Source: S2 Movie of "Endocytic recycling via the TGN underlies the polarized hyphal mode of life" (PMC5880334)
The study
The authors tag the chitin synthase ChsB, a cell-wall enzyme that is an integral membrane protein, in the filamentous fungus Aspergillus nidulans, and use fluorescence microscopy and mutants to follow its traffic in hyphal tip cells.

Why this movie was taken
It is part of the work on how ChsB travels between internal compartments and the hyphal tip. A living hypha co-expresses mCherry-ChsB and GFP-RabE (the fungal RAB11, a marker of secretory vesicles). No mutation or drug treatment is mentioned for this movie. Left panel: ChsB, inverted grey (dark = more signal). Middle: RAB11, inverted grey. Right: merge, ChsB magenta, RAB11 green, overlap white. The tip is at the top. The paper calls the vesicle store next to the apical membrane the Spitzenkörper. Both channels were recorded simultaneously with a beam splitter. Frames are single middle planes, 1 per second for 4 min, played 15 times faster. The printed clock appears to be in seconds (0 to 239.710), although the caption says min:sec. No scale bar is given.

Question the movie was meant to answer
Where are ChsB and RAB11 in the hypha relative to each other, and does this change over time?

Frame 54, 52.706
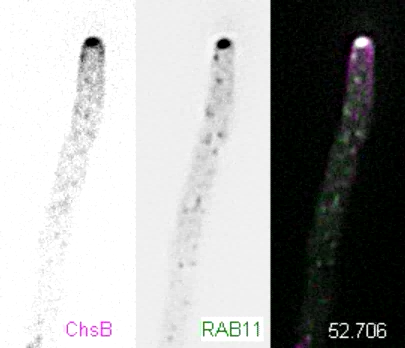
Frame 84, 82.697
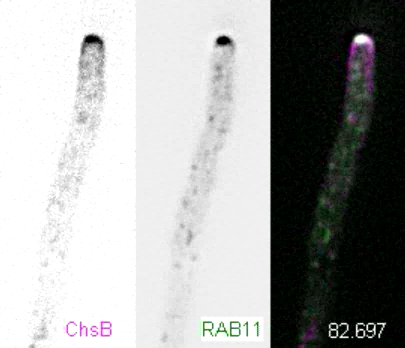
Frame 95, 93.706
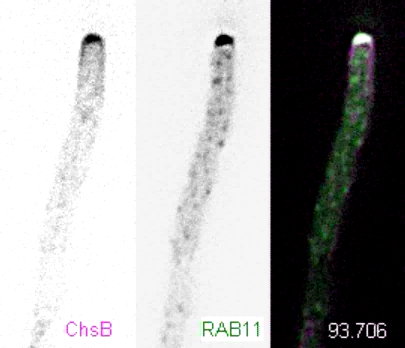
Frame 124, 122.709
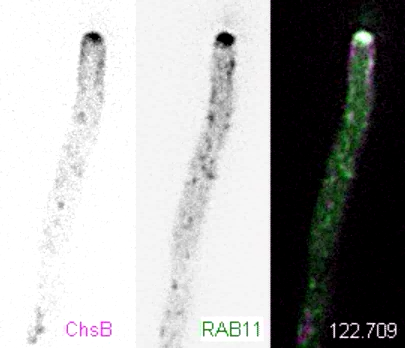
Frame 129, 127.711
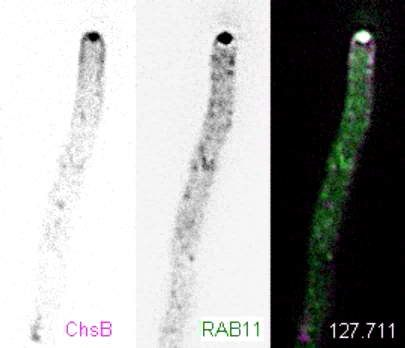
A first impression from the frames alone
Compact bodies carrying both proteins repeatedly appear beside the store, like satellite Spitzenkörper. Frames: a compact body with RAB11 and ChsB sits behind one shoulder at 26.7 s and again at 52.7 s. One separates near 103.7 s and rejoins near 106.7 s. Another condenses on the opposite shoulder at about 225.7 s, touches the store at 228.7 s, separates and vanishes. Known: satellite Spitzenkörper that form beneath the subapical membrane and merge with the main body are described in other filamentous fungi. Inference: these bodies may be vesicle clusters that bud from and return to the store, or that fuse at the flank and steer or widen the tip. Here ChsB travels with RAB11, unlike at most subapical puncta.

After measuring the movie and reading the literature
Vesicle clumps briefly sit beside the tip store
In one growing fungal hypha, on three occasions in four minutes, a small clump carrying a secretory-vesicle marker and raised chitin-synthase signal sat for 2 to 7 seconds just behind the main vesicle store at the tip; where the clumps come from, where they go and whether they shape the tip are untested.

First, what could not be tested: volume imaging, a membrane or exocyst marker, photoconversion and unclipped data are absent, and the other movie lacks RAB11 and time resolution. Cause and function are therefore untested.

A growing hypha keeps its secretory vesicles in a store under the apex. The first reader saw compact bodies with RAB11 and ChsB beside it, and compared them to satellite Spitzenkörper.

Three of four listed events hold, in one hypha. At frames 27-28 a RAB11 spot sits on the left shoulder. At 102-108 a horn of the store pinches to a knob and is a horn again. At 226-232 a round spot sits on the right shoulder, is bridged at 230, and is gone at 233. ChsB at these places exceeds neighbouring frames: z 4.3-6.1, 2.4-4.6 and 1.9-5.3, against a random 95th percentile of 1.9; but in the first event the opposite shoulder is nearly as high. The event at 54-55 fails. RAB11 display gain steps at 24 and 89 do not create the events.

The contrast with subapical puncta fails for RAB11-selected spots: they also carry excess ChsB (14.3 against 0.4). It holds in reverse: most ChsB puncta have little RAB11. Green bleed-through into ChsB is not excluded, and a shoulder spot at 77-78 lacks clear ChsB.

My leading reading, at about 45%, is unevenness of one vesicle pool, because the store often extends horns along the flanks. Evidence against it: the RAB11 gap falls to flank level at 105 and 227, and the last body was not seen to bud from the store. A satellite cluster (25%) and a pausing post-Golgi carrier (24%) remain open. One of three events leaves and rejoins; none shows an independent body merging. No midline step was seen, but width 12 px behind the tip drifts up late, before and through the last event, so widening is neither shown nor excluded.

The paper uses this movie only to say that the proteins colocalise at the store; passages and Figs 1, 2, 5, 6 and 12 show no side bodies. The nearest opened work is in Botrytis, where chitin-synthase signal in single frames covers the cap, parts of it, or submembranous spots. What is left as new is the RAB11 content, with raised ChsB, of three such bodies in one A. nidulans hypha. The 1995 satellite paper is recalled, not read.

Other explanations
(a) A true satellite vesicle cluster forming under the flank, then fusing or dispersing: about 25%. For: separation to flank level at 105 and 227, 5-7 s dwell in events 3 and 4, both proteins, brighter (LoG up to 102) than any subapical punctum (maximum 97). Against: merger of an independently formed body was never seen (0 of 3); fading in place also fits leaving the plane.
(b) An incoming post-Golgi (late TGN/RAB11) carrier pausing beside the store: about 24%, mainly event 4. For: similar size, subapical RAB11 puncta also carry excess ChsB, faint spots nearby at 222-225. Against: the first clear position is already at the shoulder.
(c) An early endosome or recycling compartment at the endocytic collar: about 5%. For: the collar lies at the base of the ChsB crescent. Against: in the paper's model RAB11 is on the outward arm; the aggregate of dynein mutants was absent in 74 of 74 wild-type tips.
(d) Artefact: about 1% for the RAB11 bodies. For ChsB, GFP bleed-through is not excluded: the ChsB/RAB11 excess ratio of subapical puncta stays at 0.20-0.26, which bleed-through would also give. Body ratios are mostly higher, but not always (25/140 at 226).
Steering: no midline step seen at 6 px behind the tip (91.6-92.9 px in the sampled means). Widening is not excluded: width 12 px behind the tip drifts from about 25 to 27.6 px by frame 241, mostly late, with event 4 inside this drift; width at 18 px also rises, about 26 to 27 px. The drift starts before event 4, so cause is untested; n = 3 has no power.

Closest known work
Nearest opened: PMC12704382 (by search words), Botrytis: a class III chitin synthase lights 'the whole apical cap, sections of it, or even submembranous spots' in individual frames; it also says SPK and crescent are both documented in A. nidulans. Same: class III chitin synthase vesicles shifting between cap and spots. Differs: one colour, other species. Left as new: only that in A. nidulans such spots beside the store carry RAB11, with raised ChsB signal (3 events, 1 hypha), one leaving and rejoining.
PMC9882835 (opened), A. nidulans: RAB11 at the tip fluctuates 10-20%; vesicle patches gather at lateral branch sites, not beside an active store.
PMC4425547 (opened), A. nidulans: ChsB mainly at the SPK, spots moving both ways; no side bodies in the passages seen.
PMC10163080 (opened): summary of ChsB traffic only.
No match for 'satellite' in PMC7389182, PMC3265482, PMC8546852, PMC3365027, PMC3210136, PMC7275032; nothing on satellites in passages from PMC3281053 and PMC6613077.
Recalled lead, not opened: Lopez-Franco, Howard and Bracker 1995, 'Satellite Spitzenkörper in growing hyphal tips' (Protoplasma). If recalled rightly it covers the satellite reading.

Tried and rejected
Display scaling as the origin: rejected for RAB11 (steps at 24 and 89, none at an event). Duplicate frames: none. Event at 54-55: rejected. ChsB unique to shoulder bodies among RAB11 spots: rejected. Bleed-through by ratio over time: inconclusive. My earlier statement that the RAB11 gap never reaches background: withdrawn, since it reaches flank level at 105 and 227. Steering: no step seen; widening: not excluded because of a late drift. Converse test: ChsB-selected puncta carry little RAB11 excess (mean 9.9, median 5.0, n = 834 detections), so the reader's remark holds in that direction.

